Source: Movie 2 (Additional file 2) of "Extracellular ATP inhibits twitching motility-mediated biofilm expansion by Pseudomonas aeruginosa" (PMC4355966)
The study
P. aeruginosa moves over surfaces by extending and retracting type IV pili (twitching), which expands its biofilms. Damaged epithelial cells release ATP. The authors test whether extracellular ATP affects this movement, using biofilms growing between a coverslip and gellan-solidified nutrient medium on a slide.

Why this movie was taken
To look at cells facing a gradient from an outside source. A filter disc soaked in ATP or water (control for added water) was dried, placed on the medium and left 1 h; wild-type strain PAK was inoculated 5 mm away. Time-lapse phase contrast, no fluorescent marker. Left panel: water disc; right panel: ATP disc. Filming is after 4 h at 37°C. Clock (min:s, top right) runs 00:00 to 26:36. Scale bar 10 µm. The discs' position relative to the frame and the ATP concentration used for this movie are not stated.

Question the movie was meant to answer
How do the cells and the biofilm edge behave over time near an ATP-soaked disc compared with a water-soaked disc?

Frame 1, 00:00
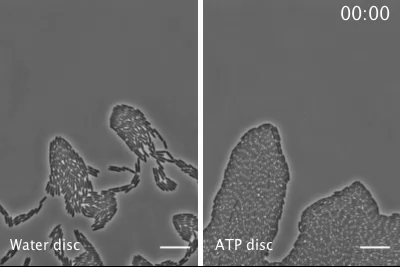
Pseudomonas aeruginosa crawls by throwing out type IV pili from its poles, letting the tips grip the surface, and retracting them to winch the rod forward. In wild-type biofilms between a coverslip and gellan medium, cells that touch side by side tend to move together as rafts. The rafts plough into fresh medium while followers use the trails behind, producing a branching network. The experiment asks whether ATP, a molecule spilled by damaged host cells, alters this behaviour when it diffuses from a nearby disc.

After 4 h, the water-disc population already has the layout of active twitching expansion. Tightly packed rods lie mostly along the long axis of blunt-headed rafts, the packing loosens toward the rear, and chains one to a few cells wide link rafts to one another across bare medium.

The ATP-disc population is organised differently: cells fill broad, continuous lobes with a sharply bounded edge, almost no internal gaps, and no outlying chains or separate rafts. This would fit reduced twitching, with growth and crowding pushing the edge outward, but dense packing alone could also come from differences in inoculum or age of this front. A single frame cannot show speed, so whether these cells still move remains open.

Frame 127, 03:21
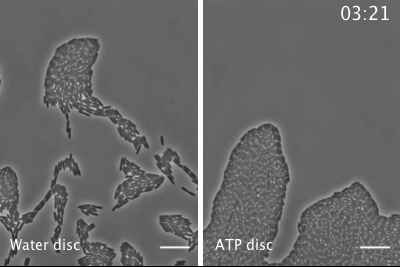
Near the water disc, the cells are twitching vigorously as cohesive groups. The leading raft travels about 34 µm, roughly 10 µm/min, far too fast for growth and consistent with many pili pulling in a shared direction. It leaves a rear cluster behind by 01:07. A neighbouring raft turns toward it, meets its flank near 02:14 and fuses with it. The enlarged raft then bends and advances more slowly, perhaps because differently aligned cells must reconcile their pulls. Its trailing stream thins and breaks, while the abandoned cluster moves off and reshapes, so rafts are temporary alliances held by side-to-side contact.

Near the ATP disc, the lobes keep the same outline down to the notches in their edge, and no cells leave. The tall lobe's tip gains at most about 0.3 µm, less than a cell width. For this interval the front has almost stalled, although pili could still tug within the packed layer. That supports reduced expansion but does not show whether ATP acts on pili directly or through stickiness and crowding.

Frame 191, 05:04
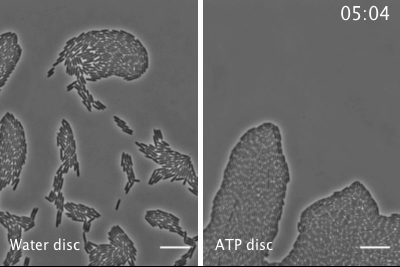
Near the water disc, the merged raft steers as a unit: its leading edge swings almost at right angles, travels about 16 µm, and slows as the head begins to curl back. The slowdown reported earlier was therefore brief. Cells stay side by side in the head while their long axes fan out and gaps open toward the rear, so the turn probably comes from unequal pulling across the raft, with followers lagging.

Lagging cells shed and are recruited again. One rod drops from the trailing chain by 03:56, stays put until 04:12, and is caught by an advancing cluster by 04:28, consistent with contact promoting movement. Two groups join and part again within a minute, and a neighbouring raft advances about 18 µm.

Near the ATP disc, the front has not stopped completely. The taller lobe's tip now lies about 1 µm beyond its starting line, while its lower flanks and the notches hold their places. This is some fifty times slower than the rafts, so growth or weak pilus pulling could each account for it.

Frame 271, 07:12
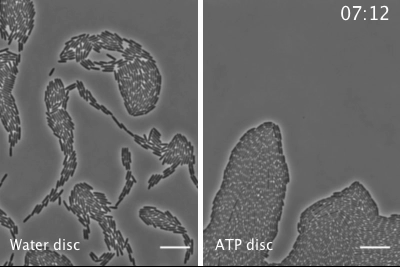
Near the water disc, the turning raft pulls itself apart. Its head completes the curl and advances about 12 µm while the rear cells lag, and a gap opens between them. The strand on the inner side of the bend joins, parts and rejoins by 06:49, closing a loop. Pilus pulling probably stretches contacts between cells until weak ones slip, while nearby cells bridge the break.

The shed tail cluster, held by a single-cell link at 06:08, is free by 06:49. By 07:12 it is part of a thin chain reaching the neighbouring cluster and touches an advancing raft that has thickened as followers fed in from behind. The chain lies roughly along the cells' earlier route. In such biofilms furrows pressed into the gel guide later cells (PMC5253354), so trail following is plausible, though this movie cannot prove it.

Near the ATP disc, the lobe's tip has gained about 1.3 µm in seven minutes while its lower flanks hold. The slow outward push that my first note suggested is therefore present, but its cause is not visible.

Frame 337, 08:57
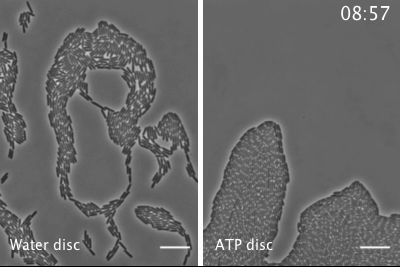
Near the water disc, separate rafts reconnect into a closed mesh, and traffic flows along it. By 07:28 the abandoned cells and a lone rod between the two groups have bridged the gap to the curled raft, restoring an arch. The raft approaching from behind then meets this limb and streams up it, thickening the arch by 08:57 while thin chains stay behind. Cells there point in mixed directions and a small bulge forms on its outer side, probably because converging groups pull against one another.

The curled head narrows but still advances about 10 µm in 105 s. It runs into one half of the chain that broke by 07:28, and by 08:22 the two halves reconnect across the arch. Pili can thus extend the network by relinking existing cells, without new growth.

Near the ATP disc, the taller lobe has lengthened by only about 1.6 µm in nine minutes, and no cells leave its edge. The low speed is thus not a brief pause on the timescale of raft turns, but neither is it a complete stop.

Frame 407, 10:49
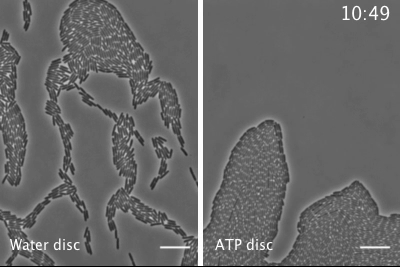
Near the water disc, the arch turns into a new leading raft. The small outer bulge becomes its front and advances about 7 µm in 75 s, until it reaches the edge of view by 10:14. Both limbs thin as the head swells and packs tightly, and rods in both move toward it at about 5 to 8 µm/min, so streaming cells feed it; division is far too slow. My last note read the bulge as opposed pulling; it now looks more like the start of a breakout.

The demand for cells strains the network behind. The feeding limb snaps by 09:36, and cells coming up from below close the gap by 10:30. The formerly curled head separates from the departing arch by 10:30, keeping only a thin chain that repeatedly breaks and rejoins. A neighbouring raft sheds its rear cells and docks on the arch's other limb by 10:49.

Near the ATP disc, the tall lobe's tip is now about 2 µm beyond its start. It advances as a smooth cap, with no comparable bulge breaking out and no thinning of the cells behind it.

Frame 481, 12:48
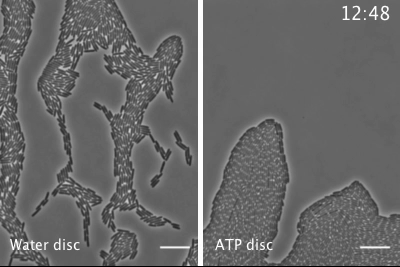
Near the water disc, recruitment turns a docked raft into a second leading front. Cells from the trailing middle raft bridge to the arch's right limb by 11:08, and within a minute the bridge becomes a broad stream of aligned rods. The docked raft then buds from its outer shoulder in line with this stream and advances about 7 µm between 11:50 and 12:48, while its old tail shortens. Rods at the shoulder move steadily outward into the bud at about 4 to 7 µm/min. Lower in the stream, traffic runs both ways until about 12:20 and only then turns mainly toward the bud.

The main head leaves the view and its rear packing loosens. Weak links yield: the diagonal chain across the loop parts by 11:31, leaving a stub on the middle raft. The left feeding chain snaps by 11:50 and is regained by 12:48, as cells from below close the gap. The left limb meanwhile swells with sideways-pointing cells, possibly a traffic jam.

Near the ATP disc, the lobes creep on slowly, the tall tip now about 2.3 µm out, although their dense population has no shortage of cells. Cell supply alone is unlikely to explain the slow front.

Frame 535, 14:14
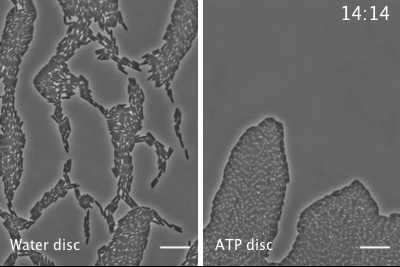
Near the water disc, the second leading front breaks free of the cells that built it. Between 12:48 and 13:58 its tip advances about 12 µm, nearly doubling its pace after 13:32 as both connecting streams thin. By 13:58 the stream from the middle raft has parted, and by 14:14 the link to the arch is barely held. Once aligned, this raft evidently needs no continuous supply; losing rearward pull may help it speed up, though better alignment could too.

Cells left on the middle raft turn sideways and pack into a knot, while the left limb extends a finger that joins the middle raft's old stub by 14:14, making a new cross-link. Those sideways cells, which I called a possible traffic jam, were more likely starting this finger. The left feeding chain snaps again, and a raft from below advances about 8 µm to meet the middle raft's tail.

Near the ATP disc, the tall lobe's tip is about 2.7 µm beyond its start and the smaller lobe's peak about 0.5 µm. Both still advance without shedding a cell, so side contacts there do not break as they do in the water mesh.

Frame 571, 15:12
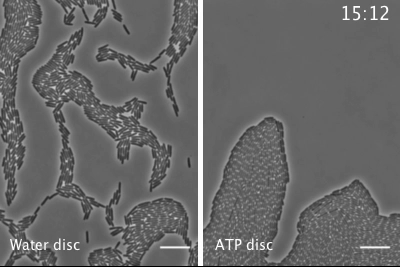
Near the water disc, the new cross-link becomes the main conduit of the mesh. By 15:12 the one- to two-cell finger is a broad diagonal stream of mostly aligned rods, while the middle raft's tail stretches to single file, parts by 15:02 and ends about 13 µm shorter. Rods in the link move mainly toward the left-limb knot, at about 4 to 7 µm/min, so the raft's own cells are turning into the link. The upper link to the departing arch thins and breaks.

The left feeding chain closes by 14:33. Cells below then climb into it as a thick column, draining their own link until it gaps. The raft from below does not feed the middle raft: its head curls away about 12 µm.

A rod dropped from the thin outer chain slips about 3 µm backward and then stops, while the chain climbs about 11 µm toward the second front. This is again consistent with contact promoting movement; individual cells rarely move alone in this kind of biofilm (PMC5253354).

Near the ATP disc, the taller lobe's tip is about 2.9 µm beyond its start, still without a breakout.

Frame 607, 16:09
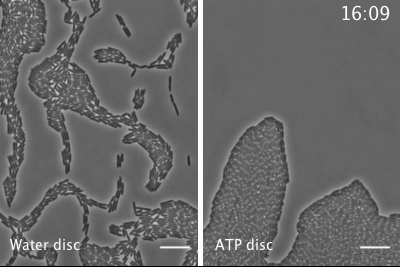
Near the water disc, the cross-link spends its cells and becomes a weak neck. The broad stream loosens in its middle and is only a few rods wide by 16:09, while the left-limb knot swells and packs tightly. Rods in the link still move toward the knot at about 4 to 5 µm/min, so the middle raft's cells feed it, although the left column also supplies the knot. The knot's upward finger regains the departing arch's tail by about 15:40, and the raft sheds small clusters from both flanks.

The left feeding column thins at its base and parts by 15:50; one rod nearly bridges the gap at 16:00, but it reopens. Cells thicken the chain below into a smooth arch that bypasses the column. A chain descending from that arch reaches a stationary lone rod by 16:00, so recruitment also works away from the leading fronts. The second front leaves view, its thin tail snaps, and the dropped rods barely move.

Near the ATP disc, the tall lobe's tip shows little measurable gain over this minute and stays about 3 µm beyond its start.

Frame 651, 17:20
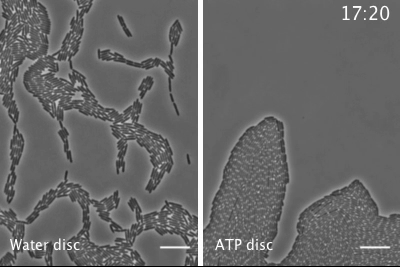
Near the water disc, the packed left-limb knot empties from within. Gaps open among its cells by 16:44 and enlarge into a hollow; by 17:20 a crescent remains, touching the large raft beside it, while the upward finger thickens and hangs on by a few rods. Division or growth could not remodel it this fast. Rods in the finger leave upward at about 5 to 12 µm/min, and net movement in the cross-link turns from toward the knot to away from it after about 16:45. Groups leaving in different directions probably tear the side contacts.

The neck I called weak proves repairable: cells rebuild it into a broad junction and send a branch toward a nearby small cluster. The short vertical chain below also frees itself, takes in the stationary rods ahead by 16:32 and docks on the middle raft by 16:44. Another chain reaches a dropped rod, which barely moves, so contact does not mobilise cells at once. The left feeding column briefly reaches the lower arch, then thins and parts again by 17:10.

Near the ATP disc, the tall lobe is about 3 µm longer than at the start, and cells well behind its tip have shifted forward too, so the packed layer is moving as well as its rim.

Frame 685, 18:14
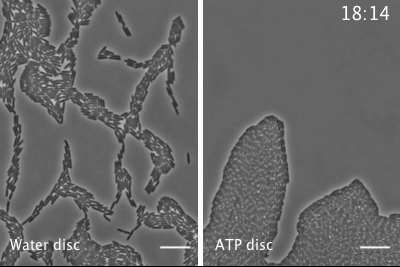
Near the water disc, cells from the large neighbouring raft refill the knot that had hollowed out. The finger's thin link to the departing raft snaps by 17:29. Rods from the large raft then spread across the crescent's open side, and by 18:14 only small gaps remain. A hollow is thus a temporary imbalance between cells leaving and arriving.

The branch from the junction takes in the small cluster, joins the outer chain by 17:48, and thickens into a column touching the group at its top. Its rods climb at about 10 to 13 µm/min while the middle raft loosens and narrows, probably supplying them. Abandoned chains are thus reused as branches.

Single-file bridges are less secure. By 17:48 two link the upper network to the groups below; both part by 18:04. One rejoins, while the other leaves a roughly 6 µm gap and a spike drawn up from the lower arch, suggesting that opposed pulls broke it.

Near the ATP disc, the taller lobe's tip is about 3.4 µm beyond its start and its lower flanks have not spread.

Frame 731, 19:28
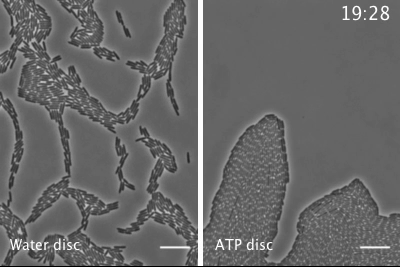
Near the water disc, the mesh swaps partners faster than it gains or loses cells. The roughly 6 µm gap below the refilled knot closes by 18:40, as a rod from the knot meets the lower arch's spike. By 18:52 the spike has let go of the arch and hangs from the knot, but the arch regains it by 19:28. Spike cells thus changed groups intact, probably because pilus pull and side contact outweighed the older link.

The knot's rods align into a broad diagonal stream linking it to the junction. Alignment does not mean one-way flow: net movement runs into the knot until about 18:50, and then rods pass in both directions. Beyond the junction the outer column's head thickens and leaves view while its base thins; its rods climb at about 4 to 7 µm/min, so the head is probably drawing in the column's own cells. The junction's two lower branches break free, and one docks on the raft below. The departing raft loses the knot by 19:05, rounds its rear, and meets a small cluster shed by the outer column. Isolated rods still barely move.

Near the ATP disc, the tall tip is about 3.9 µm and the smaller lobe's peak about 1 µm beyond their starting lines.

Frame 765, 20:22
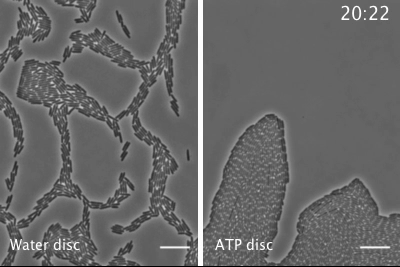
Near the water disc, the departing raft splits, as its rear cells reverse and join the outer column. The small cluster it met bridges to a side arm of that column by 19:37. Its rear rods then align along this bridge into a broad stream, moving toward the column at about 6 to 9 µm/min and separated from the raft's upper part by 20:22. Single P. aeruginosa cells reverse, spontaneously or on collision, by switching their active pili to the other pole (PMC10519157), so such a switch probably drives this turn, though drag through side contacts could help.

A finger from the knot's upper edge stretches to this stream by 20:03 and changes sides, losing the knot by 20:12. The knot also loses the large raft, yet its blunt end stays tightly packed while its stream to the junction narrows. Meanwhile, its once fragile spike thickens into a column several rods wide, so a weak bridge can become a traffic route. The right-hand lower group climbs to regain the outer column, while the far-left chain fragments.

Near the ATP disc, the tall lobe gains almost nothing measurable in this interval and stays about 3.9 µm beyond its start.

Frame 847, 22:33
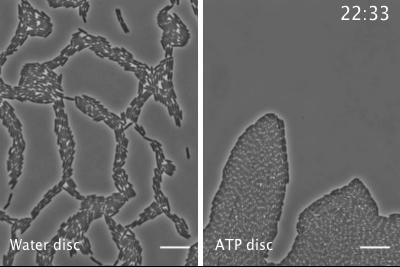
Near the water disc, the packed knot breaks out again in a new direction. A corner of its blunt end protrudes from 21:26, advances at least 4 µm and leaves view by 21:52, then broadens into a stream of aligned rods as the knot shrinks. By 22:33 a single rod holds its old diagonal stream. Rods in the knot move outward at about 3 to 5 µm/min while those in the diagonal move toward the junction, so opposed pulls have probably thinned that route.

Other links rebuild meanwhile. The stream that deserted the knot extends back to it by 22:11. Cells below the junction gather the drifting pair, and by 21:52 meet the lower raft as it turns upward, making a broad conduit. The right-hand lower group thins to a chain while the outer column swells; its rods climb at about 3 to 9 µm/min, so it probably supplies that column, whose head packs into a raft on a narrow neck. The fragmented far-left chain regroups into a column. Isolated rods barely move.

Near the ATP disc, the tall lobe's tip is about 4.2 µm beyond its start. Two minutes remodel the water mesh more than the whole movie so far has remodelled these lobes.

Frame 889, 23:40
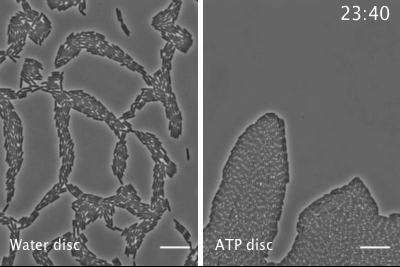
Near the water disc, the packed knot regains its diagonal route but keeps losing cells. The single rod instead held until 22:56, when knot cells turned along it, and by 23:08 they form a continuous aligned stream reaching past the junction. Traffic on it is not a one-way drain: net movement is weakly toward the junction until about 23:05, then 2 to 3 µm/min back toward the knot. The knot's other side still moves outward at 2 to 5 µm/min, so it probably empties largely along its earlier breakout route. It splits by 23:28, leaving a small cluster about 7 µm across attached by a few rods.

The right-hand chain thickens from near single file to several rods wide, fed first by cells climbing from below and later also by rods coming down from the junction.

The upper stream loses the knot by 23:28, and its freed end packs into a smooth, blunt head. Below the junction, the broad conduit thins and parts as the lower raft's corner swings toward the right-hand chain and joins it. That chain sheds a few rods from its tail.

Near the ATP disc, the tall tip is about 4.4 µm and the smaller peak about 1.4 µm beyond their starts.

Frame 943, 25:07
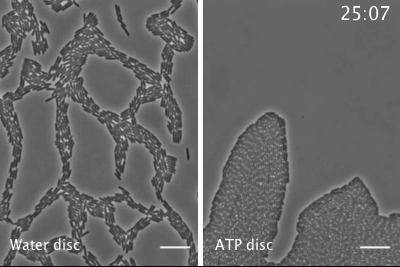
Near the water disc, the upper stream regains the knot and turns its own bend into a new front. The blunt head touches the knot's remnant by 23:53 and also joins the small cluster by 24:09. The limb between them then thickens into a broad, aligned stream, while a corner grows at the bend from 24:25. By 25:07 this has become a narrow finger, about 6 µm beyond the earlier edge. Supply is one-sided: rods in the left limb stream toward the bend at about 8 µm/min, and the long left column below climbs at 4 to 8 µm/min to join them, while the right limb carries mixed traffic. Cells in the diagonal route also move toward the knot for a while near 24:30, as that route narrows. This resembles the earlier arch breakout, but there both limbs fed the head.

The lower network pays out cells into thinner links. The short column below the junction stretches to a single-file neck and ends free by 25:07. The lower raft loosens into an open mesh, and the right-hand column, separated from it by 24:51, hooks onto a long chain descending beside it.

Near the ATP disc, the tall lobe's tip is about 4.6 µm beyond its start.

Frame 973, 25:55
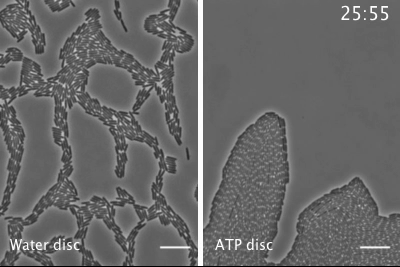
Near the water disc, the new finger nearly stalls while cells crowd in behind it. Its tip gains only about 1 µm in 48 s, far slower than its first push, and packs into a small knob. The bend beneath broadens, its inner edge shifting roughly 3 µm into the loop. The left limb still delivers rods at about 4 to 7 µm/min, but net movement in the right limb fades and then turns away from the bend. With mixed orientations and one limb pulling back, my "new front" has so far failed to break out.

The knot's small cluster opens a narrow gap from the junction by 25:23. Its rods then line up across the gap, and by 25:48 they form a broad link again. A curled group approaching its other side touches it by 25:55. The lower raft also gathers into a thick wedge at the foot of the long column, strengthening that thin joint, while the loop's right-hand cross-link narrows to a strand.

Near the ATP disc, the tall lobe shows no measurable gain over these 48 s, as expected at its slow average pace.

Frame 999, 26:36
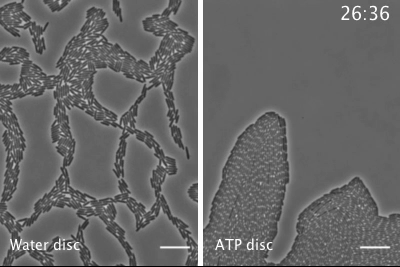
Near the water disc, cells of the diagonal stream rush back into the knot end, at about 10 to 12 µm/min. That end thickens by about 2 µm into the loop, while the stream's far end, at the old junction, thins, nearly parts by 26:20-26:30, and hangs on by a rod or two at 26:36. The short column descends about 5 µm to dock below by 26:08, loses its upper attachment by 26:14, and regains the diagonal by 26:36. Probably, pulls toward opposite ends broke that neck.

The finger widens but barely advances. The right-hand raft swells as its column thins, probably drawing in that column's cells; the tail reaches a lone rod, which still barely moves. The joint I called strengthened was only briefly so: the lower raft's wedge spreads sideways, leaving a narrow neck.

Near the ATP disc, the taller lobe ends about 4.7 µm longer than it began, roughly 0.2 µm/min, with its lower flanks and base notch in place. Over 26 minutes, this supports suppressed twitching expansion near ATP, but cannot separate altered pilus activity from adhesion, crowding, slow growth or front age.

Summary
Near the water disc, *P. aeruginosa* expands as a network of rafts that exchange cells, driven most probably by type IV pili. Aligned rods advance together, the leading raft at about 10 µm/min by 03:21, while lagging cells stretch into chains. Chains break and rejoin by contact, and cells streaming along them feed new fronts, as at the arch by 10:49 and the second front by 14:14. Many streams carry traffic both ways, so alignment alone does not show which way cells go. Later cells mostly remodel the mesh: the knot hollows by 17:20, refills by 18:14 and splits by 23:28. The last finger, fed mainly from one limb, crowds without breaking out by 26:36.

Near the ATP disc, cells stay in dense lobes that release no cells, but the lobes are not still. The tall lobe's tip creeps forward about 4.7 µm, roughly 0.2 µm/min and some fifty times slower than the rafts; the smaller peak gains about 1.5 µm. Cells behind the tip move too: about 3 µm near the top, 2 µm midway and almost none at the notch at its base. The layer is thus stretching along its length rather than being drawn out only at its rim. Growth or weak twitching could produce this.

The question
The movie answers the descriptive question clearly for these two fields. Near water, rafts break away, turn, merge and leave behind a changing mesh (00:00, 10:49, 16:09, 22:33, 26:36). Near ATP, the same frames show a cohesive edge that keeps its general shape and creeps forward.

It answers whether ATP causes the difference only partly. The ATP lobes already looked different at 00:00, and only one field per condition is shown. Front age, density, growth and adhesion could contribute. In the paper's other movie, with ATP mixed into the medium, cells at 2.5 and 5 mM still rearrange while a 7.5 mM front hardly moves. That fits strong suppression at high dose, but each dose is again one field. A response to gradient direction cannot be judged, because the discs' positions are unstated. Individual pili are not visible.

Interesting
1. The tall ATP lobe lengthens while its lower flanks stay pinned; only the shoulder just below the tip broadens, by about 2 µm. Matrix or adhesion may hold the sides while growth pushes the tip. I am confident of the creep, but unsure of the cause. Track cells and division, then compare pilus-deficient mutants and DNase treatment with untreated lobes.

2. Forward movement inside the tall lobe falls off gradually from tip to base. Growth spread through the layer would give this pattern, and so would many weak pilus pulls. The stretch is only about a tenth over 27 minutes, so growth alone would have to be slow or partly directed out of the plane. I am confident of the pattern, not its source. Measuring single-cell elongation, with confocal stacks to detect stacking, would separate these.

3. Isolated rods near water creep at most about 0.5 µm/min for long periods, yet rafts travel rapidly and recruit some of them, and streams reverse. Individual movement is rare in this kind of biofilm (PMC5253354), and single cells reverse by switching their pilus pole (PMC10519157). Contact may promote movement, but some touched rods stayed still. I am fairly confident of the pattern, not the mechanism. Track single cells before and after contact while labelling pili, and vary matrix or extracellular DNA; pilus labelling would also test whether pole switching precedes reversals.

